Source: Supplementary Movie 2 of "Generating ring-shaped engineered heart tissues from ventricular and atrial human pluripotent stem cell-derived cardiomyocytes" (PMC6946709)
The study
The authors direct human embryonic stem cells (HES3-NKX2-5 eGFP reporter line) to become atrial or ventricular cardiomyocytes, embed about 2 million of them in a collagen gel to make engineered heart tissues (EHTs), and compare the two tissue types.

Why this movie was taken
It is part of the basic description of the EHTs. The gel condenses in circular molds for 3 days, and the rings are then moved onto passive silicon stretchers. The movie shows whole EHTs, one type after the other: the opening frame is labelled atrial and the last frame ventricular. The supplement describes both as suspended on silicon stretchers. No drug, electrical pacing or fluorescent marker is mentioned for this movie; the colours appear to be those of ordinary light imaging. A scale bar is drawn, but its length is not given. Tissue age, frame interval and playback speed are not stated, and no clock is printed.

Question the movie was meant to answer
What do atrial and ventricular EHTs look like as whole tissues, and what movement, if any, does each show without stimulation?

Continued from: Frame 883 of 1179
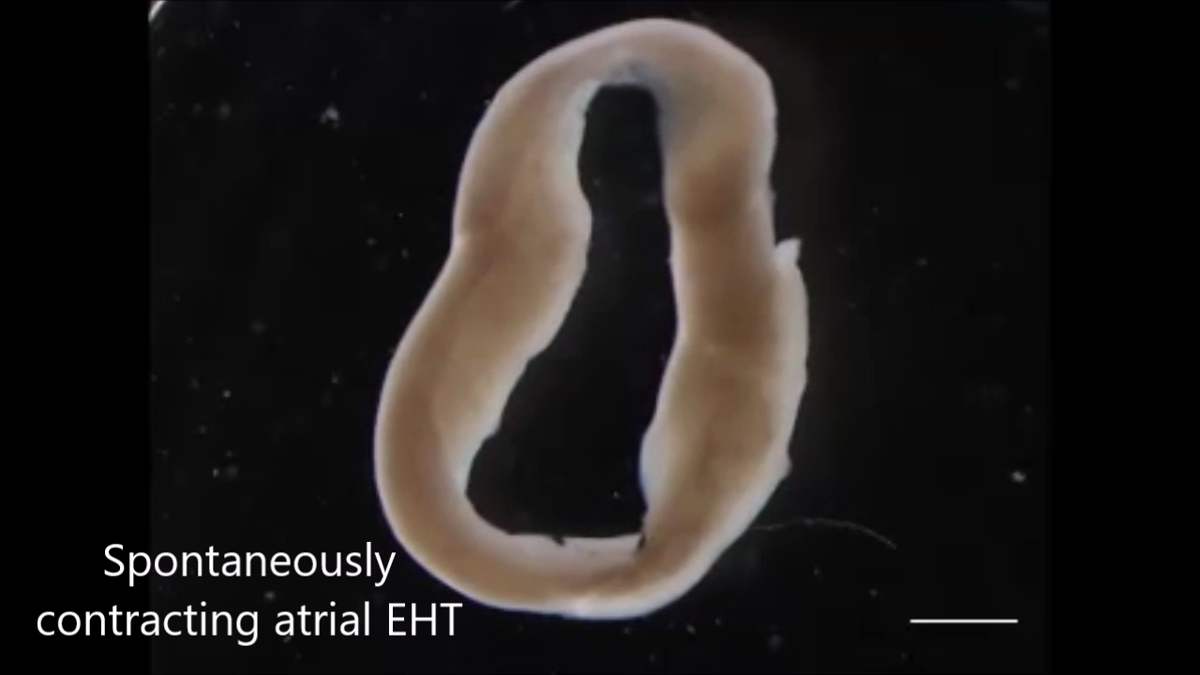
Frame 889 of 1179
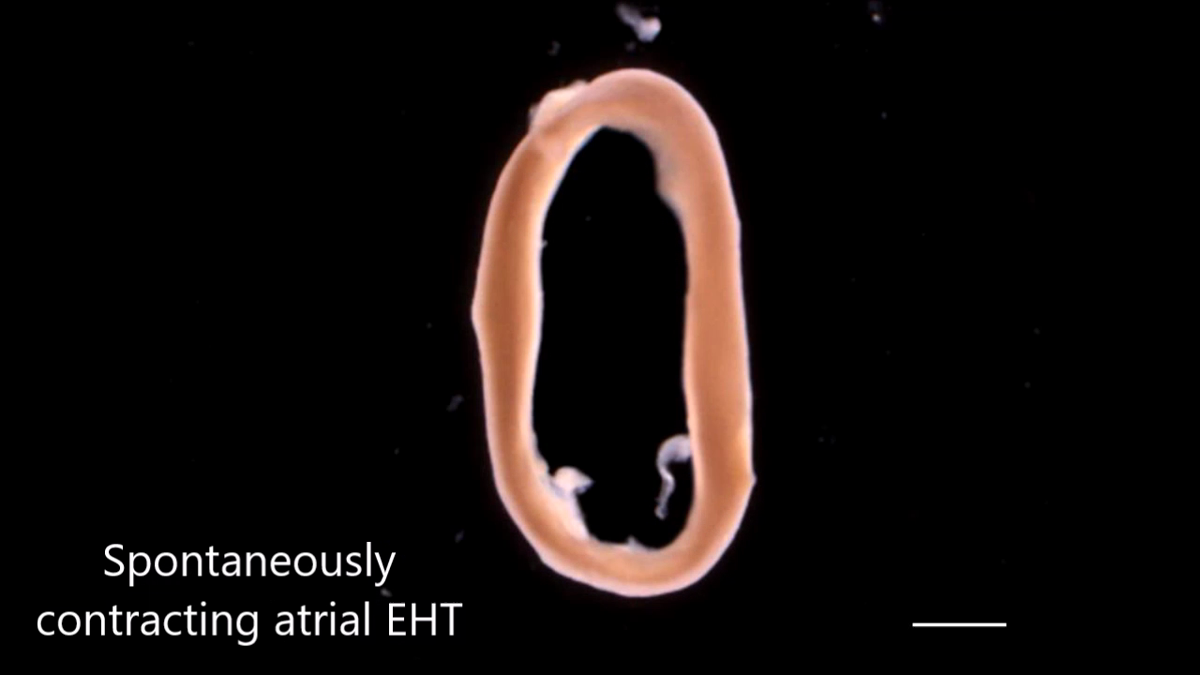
The first atrial muscle stays still until a cut brings in a different EHT, so the abrupt slimming is neither contraction nor compaction. Its label still reads atrial, but that may carry over from the previous clip. The slender, even band resembles the earlier ventricular ring, so I leave its cell type open.

These cells have compacted their collagen into a closed loop with a wide lumen. Its arms are about half as thick as the previous ring's, if both scale bars mark the same length. Tighter compaction, fewer surviving cells or less retained matrix could explain that; thickness does not measure force. Ragged tags inside one end are probably poorly integrated gel or tissue damaged in handling.

No posts are visible, yet the ring stays elongated, so its matrix has probably kept a shape set by stretching. No beat shows yet. Thinner arms should bend more easily, so shortening may be clearer here.

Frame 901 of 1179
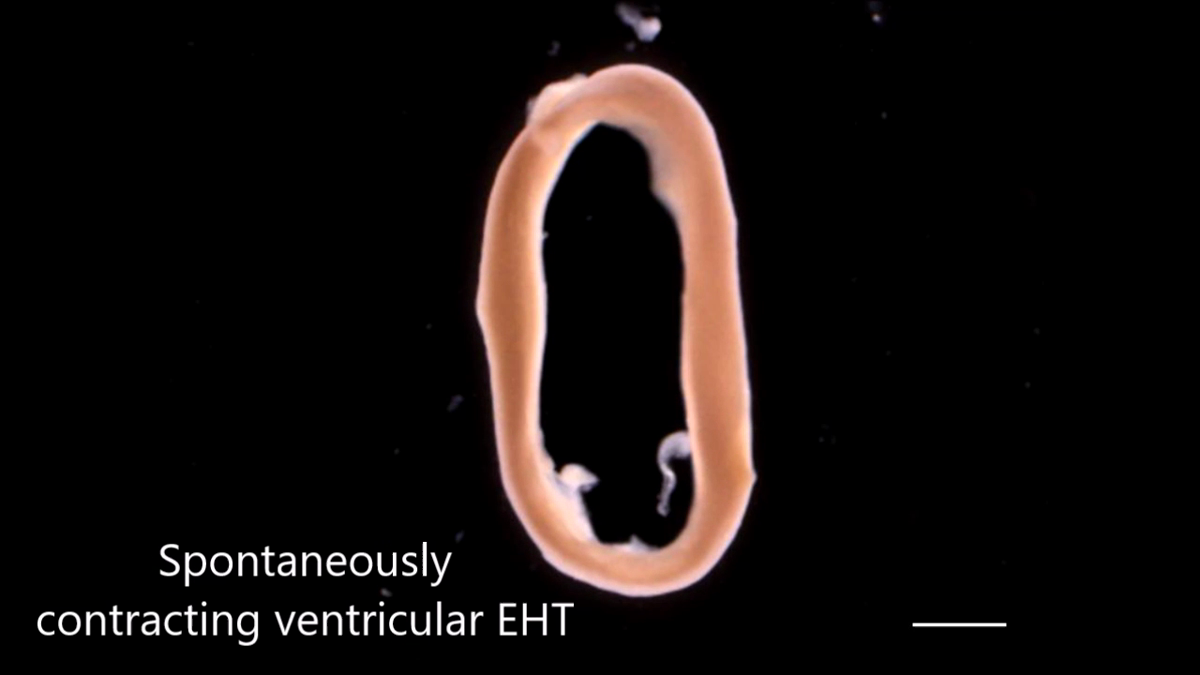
The label now identifies this ring as ventricular, and its muscle makes a clear, whole-ring beat. The two ends draw together by roughly 3% while both arms spread apart, then everything reverses. Debris outside stays put, so neither drift nor zoom explains it. The main excursion fits within about ten frames. Each recorded image is repeated for about five frames, so the true peak may have been missed and the course of the beat is only coarsely sampled.

Both arms take part, which suggests that excitation reached the whole loop, probably from a spontaneously depolarising site through gap junctions; these few images cannot show whether one region led. The lumen widens as it shortens, correcting my expectation that an unloaded ring would simply narrow it. Active tension seems to round the elongated loop, bending it as much as shortening it; compacted collagen then probably springs it back.

The ring ends about 1% longer and 2 to 3% narrower than in its first image, so that image did not show the muscle at rest: it had either not finished relaxing or had already begun to contract. One beat gives no rate.

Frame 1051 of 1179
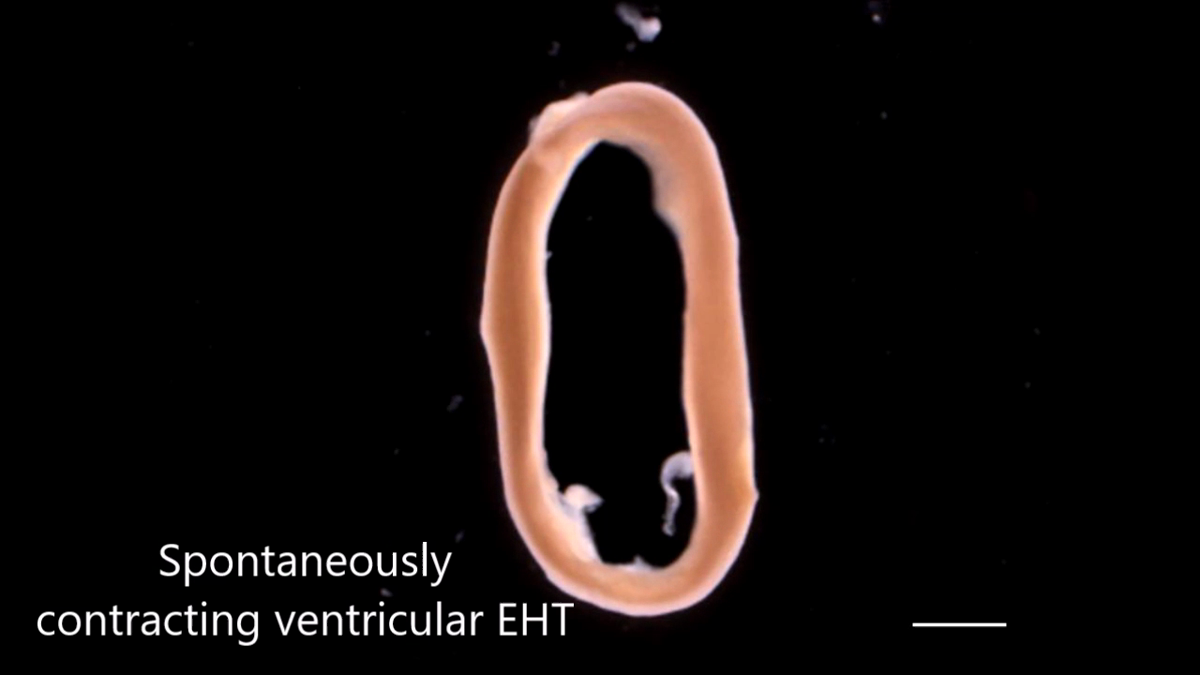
The ventricular ring beats three more times, about 40 frames apart, and rests between beats. At each one its ends draw together and its arms bow outward: by about 5% in length in the first and third, and by over 7%, with the ring more than a tenth wider, in the second. Because each recorded image is held for about five frames, these differences may only reflect how close an image fell to the peak. The roughly 3% I gave earlier was therefore not the limit of its shortening.

The outline's perimeter falls by only about 2%, so the ring mostly changes shape. Uniform sarcomere shortening would shrink both length and width, so force is probably uneven across the band's thickness and bends the arms outward. The collagen and relaxing cells then restore the resting form, with no sign of lasting contracture.

The ring also travels lengthwise toward its tagged end, by about 3% of its length in all. It moves in steps of about 1 to 2% at each beat and hardly at all in the rests, while outside debris stays fixed. Steady fluid flow would not do this, so the contractions themselves probably push the unanchored ring along. Even intervals suggest a regular intrinsic pacemaker.

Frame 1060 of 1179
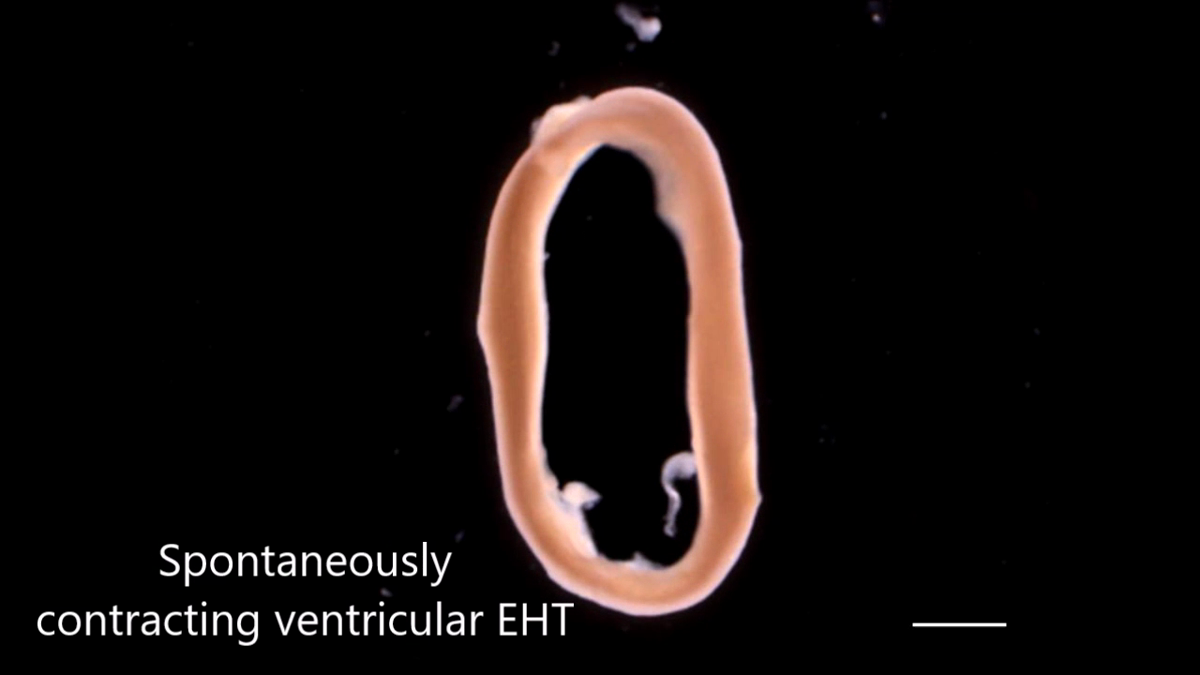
The ventricular muscle runs through almost a whole beat here, about 40 frames after the last. From its long posture, the ring has shortened by about 7% and widened by about 12% in the next recorded image; one image later it has nearly recovered. Images are held for about five frames, so these are upper limits on the speed of the rise and fall. The excursion matches the strongest beat described last, so the first beat's 3% was more likely missed at its peak than truly weaker.

Both ends move inward about equally, and both arms bow along most of their length, the slimmer one about one and a half times as far as the thicker one. Excitation therefore seems to reach the whole loop, and the unequal bowing probably reflects lower bending stiffness in the slim arm, more force there, or a different stage of the twitch in each arm.

The ring remains about 1% shorter and 2% wider than at the start. Its stillness over the last two frames is only a repeated image and says nothing about the speed of late relaxation. The inner tags simply ride with the wall.

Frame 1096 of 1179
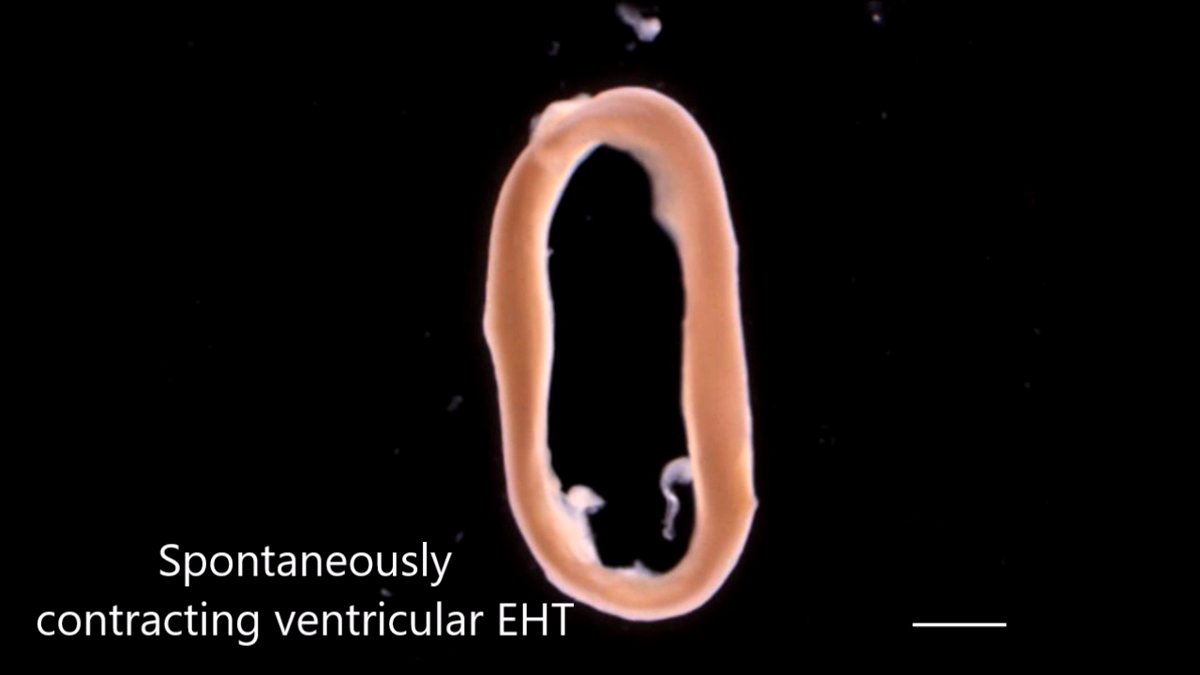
The ventricular ring finishes relaxing, rests, and at the very end begins another beat. Most of the missing 1% in length and the extra 2% in width is recovered in the first new image, within about five frames. A much smaller remainder, about 0.2% in length, then creeps back over the next 20 to 25 frames. Elastic recoil and calcium removal therefore account for most of the relaxation, and only the faint tail needs slow viscoelastic settling of collagen and cells, or late crossbridge detachment.

The muscle then stays at rest, probably while pacemaker-like cells depolarise slowly toward threshold. The rest fills most of the cycle.

The last image differs from rest. The end opposite the tags has moved slightly inward, the flank beside it bulges a little, and both arms farther along have drawn inward, leaving the ring about 1.5% narrower than in its resting shape while its length has hardly changed. Outside debris stays put. Local contraction probably has begun near the untagged end before the rest of the loop is active, which would place the origin of this beat there. The playback speed is unknown, so this gives no absolute beat rate.

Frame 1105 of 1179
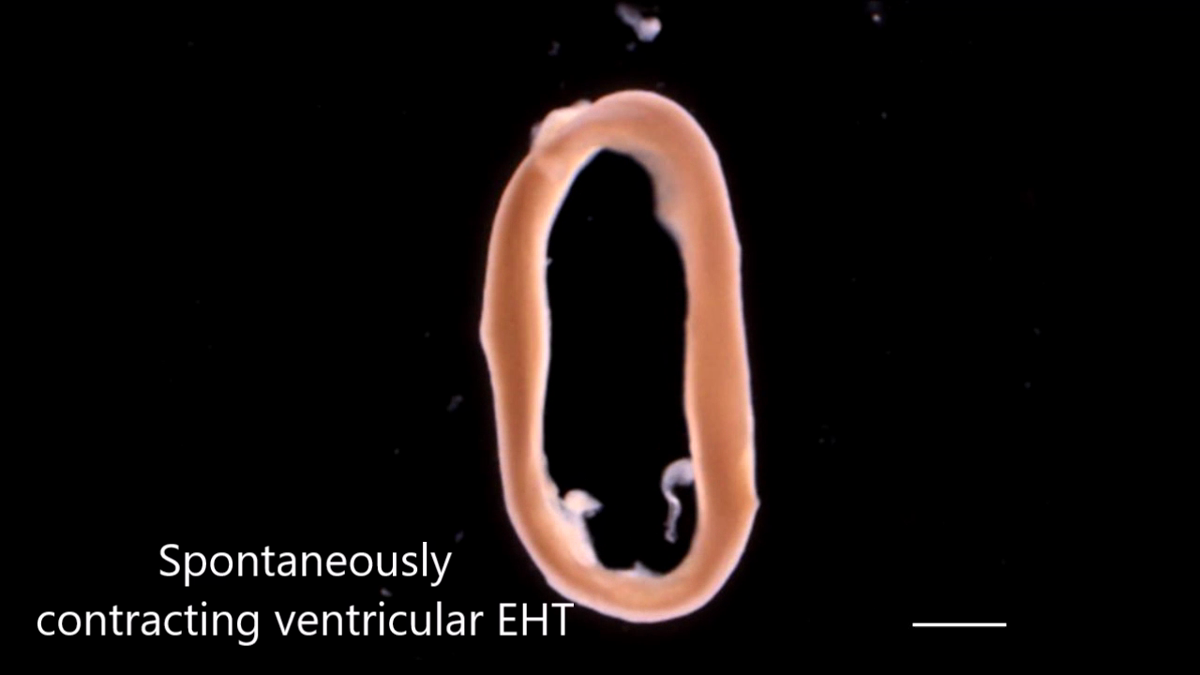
The ventricular ring goes on from that first local movement to another fast, whole-loop beat. Both ends now move inward, shortening the ring by about 5%, while it widens by about 10% relative to rest. By the current frame its full length has nearly returned and it is less than 1% wider than at rest, so the recoil is almost complete within one or two recorded images.

This peak comes about 45 frames after the last, slightly longer than the earlier intervals of about 40, although images held for about five frames blur the difference. The twitch fills only about a fifth of the cycle, which supports a long diastolic rest ended by slow self-depolarisation.

Both arms bow outward by similar amounts this time, and in the thicker arm the greatest bowing lies toward the tagged end, where in the previous beat it was nearer the middle. The images probably catch different stages of the same twitch, with the bend travelling along the arm from the untagged end, where this beat began. A thin fringe appears inside the tagged end only while the ring is shortened, suggesting that the wall also rolls slightly as it bends.

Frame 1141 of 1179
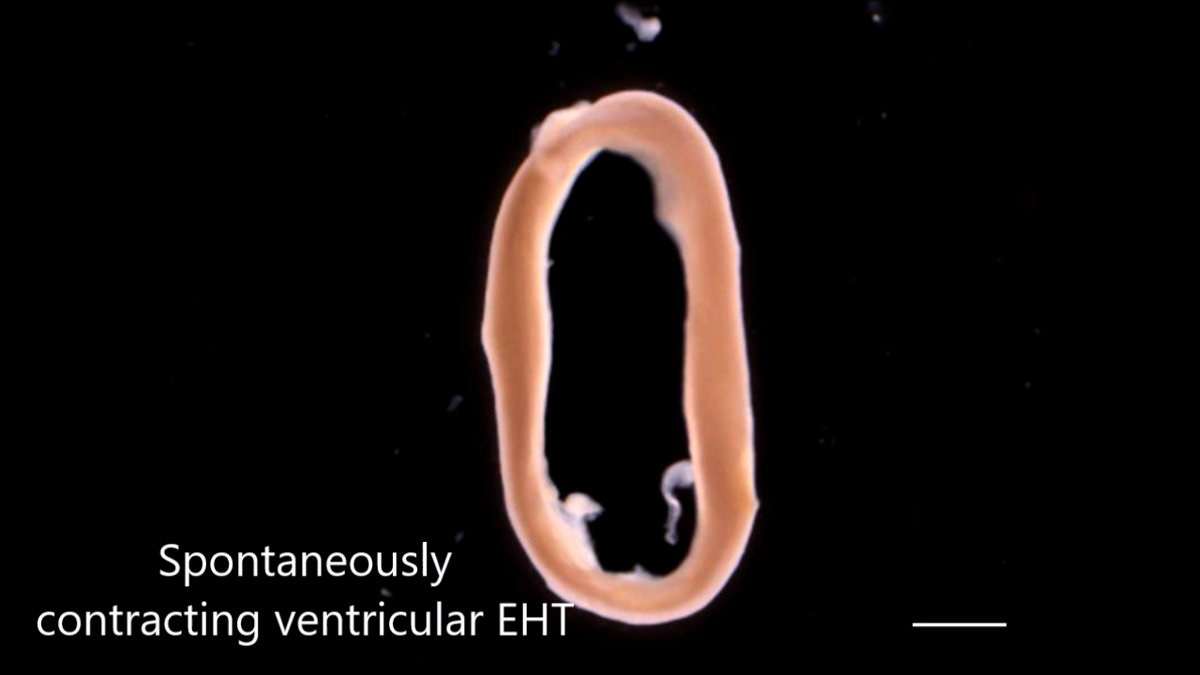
The ventricular ring stays in diastole throughout this interval, completing the last of its relaxation without firing again. It narrows by only about 1% and lengthens by less than half a percent, close to the limit of what can be resolved. The slimmer arm settles slightly inward while the end carrying the tags eases outward, and outside debris stays put. This is the same direction and size as the faint tail after the previous beat, so it gives modest support to slow viscoelastic creep of collagen and cells; late calcium removal could still contribute early on.

No strong shortening appears, and a beat would not have been missed even with each image held for about five frames. About 40 frames have now passed since the last peak. Earlier peaks came 40 to 45 frames apart, so the quiet is still a normal rest, though the next beat is due. Pacemaker-like cells are probably depolarising slowly toward threshold meanwhile, but ordinary light cannot show this: an electrically silent ring would look the same.

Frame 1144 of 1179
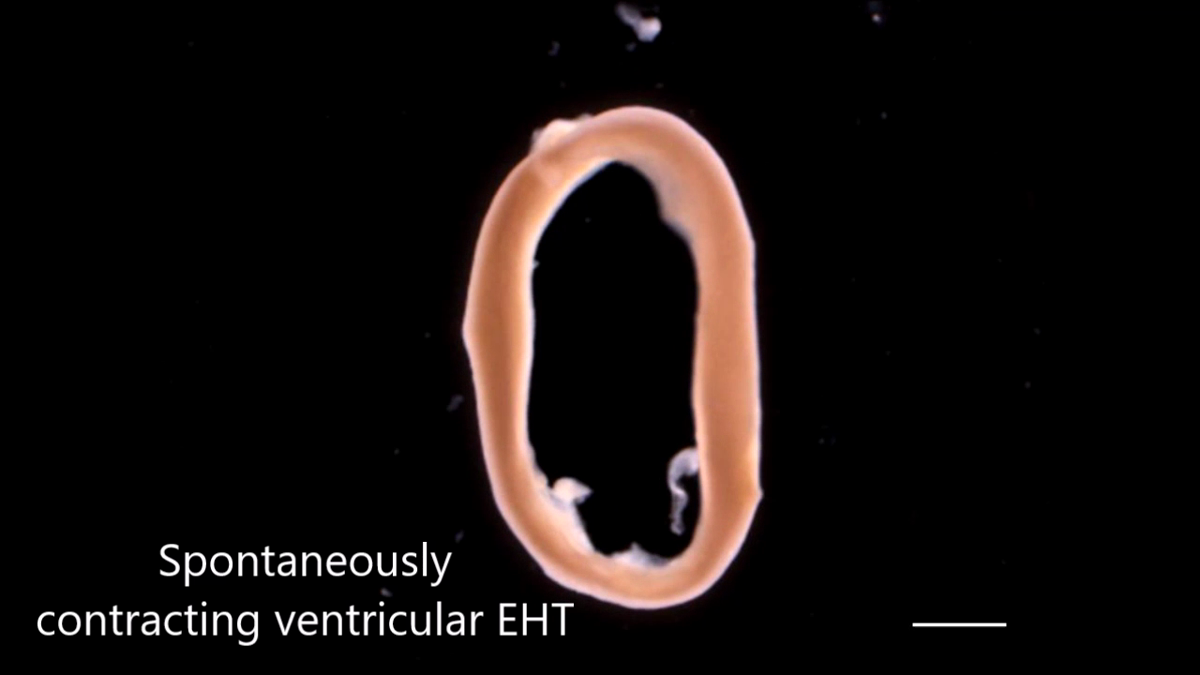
The ventricular ring ends its rest with another fast beat. In a single new image both ends have moved inward by similar amounts, shortening the ring by about 6%, while the arms bow apart and widen it by about 8%; outside debris stays put. The outline's perimeter falls by only about 2% and the arms do not visibly thicken, so modest sarcomere shortening again mainly bends the elongated loop toward a circle. The fringe inside the tagged end reappears, supporting slight rolling of the wall.

The thicker arm bows most on its half toward the untagged end and hardly at all beside the tags, whereas the previous beat's image showed the reverse. This is probably an earlier stage of the same spreading contraction, with gap junctions recruiting the loop from the untagged end over a few frames.

This peak, or near-peak, comes about 45 frames after the last, like the interval before it and slightly longer than the earlier intervals of about 40. The series favours a regular intrinsic rhythm that may be slowing a little. The preceding quiet was therefore a normal diastole and not failure to fire. Relaxation has not yet been seen, so this may not be the full excursion.

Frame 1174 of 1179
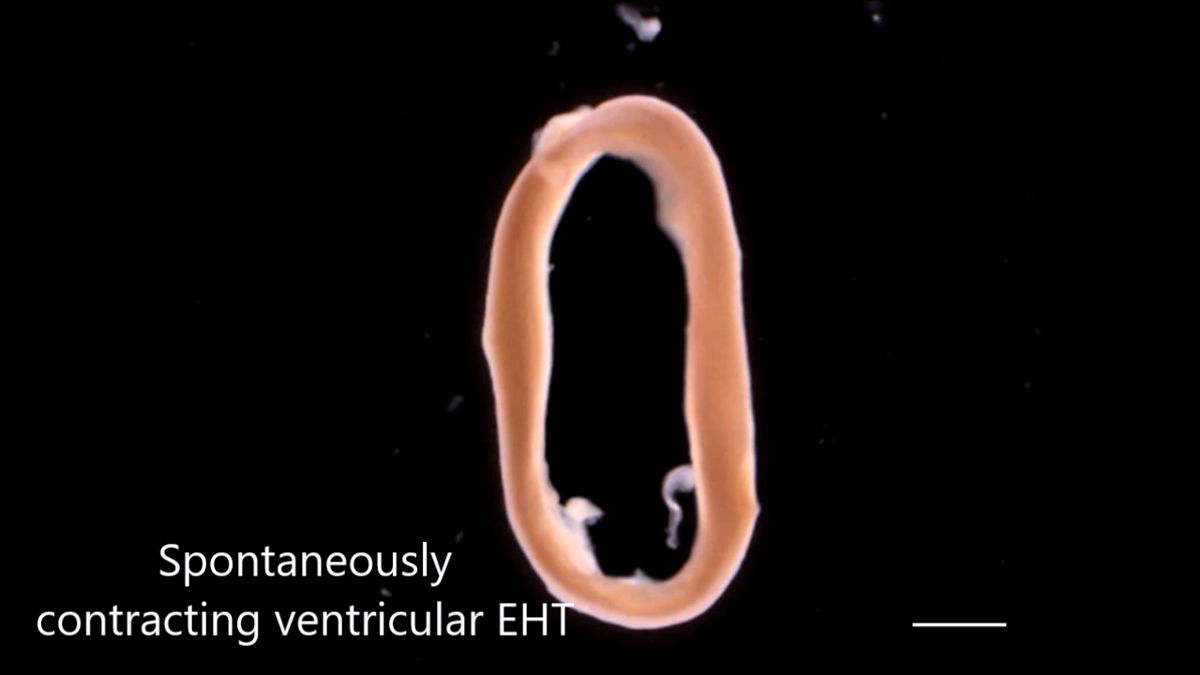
The ventricular ring completes its relaxation and goes back to rest, giving the falling half of the beat that the previous note lacked. About three-quarters of the lost length returns in the next recorded image, within about five frames, and nearly all of it, with the narrowing of the ring by about 7%, within ten to fifteen. The fast phase probably reflects calcium removal and crossbridge detachment releasing collagen that springs the loop long again; the fringe inside the tagged end recedes as the wall rolls back. A remainder of a few tenths of a percent settles over the following frames, with the same time course as after the two previous beats, so the faint slow tail is a repeatable property of this tissue.

The tagged end travels about twice as far as the other, because the whole ring comes to rest almost 1% of its length farther toward that end. It made a similar step at each earlier beat and stayed nearly still in the rests, so the beats themselves probably move it.

About thirty frames have passed since the peak without another contraction. This fits the cycle of 40 to 45 frames, and with five frames left no further beat is likely to be seen.

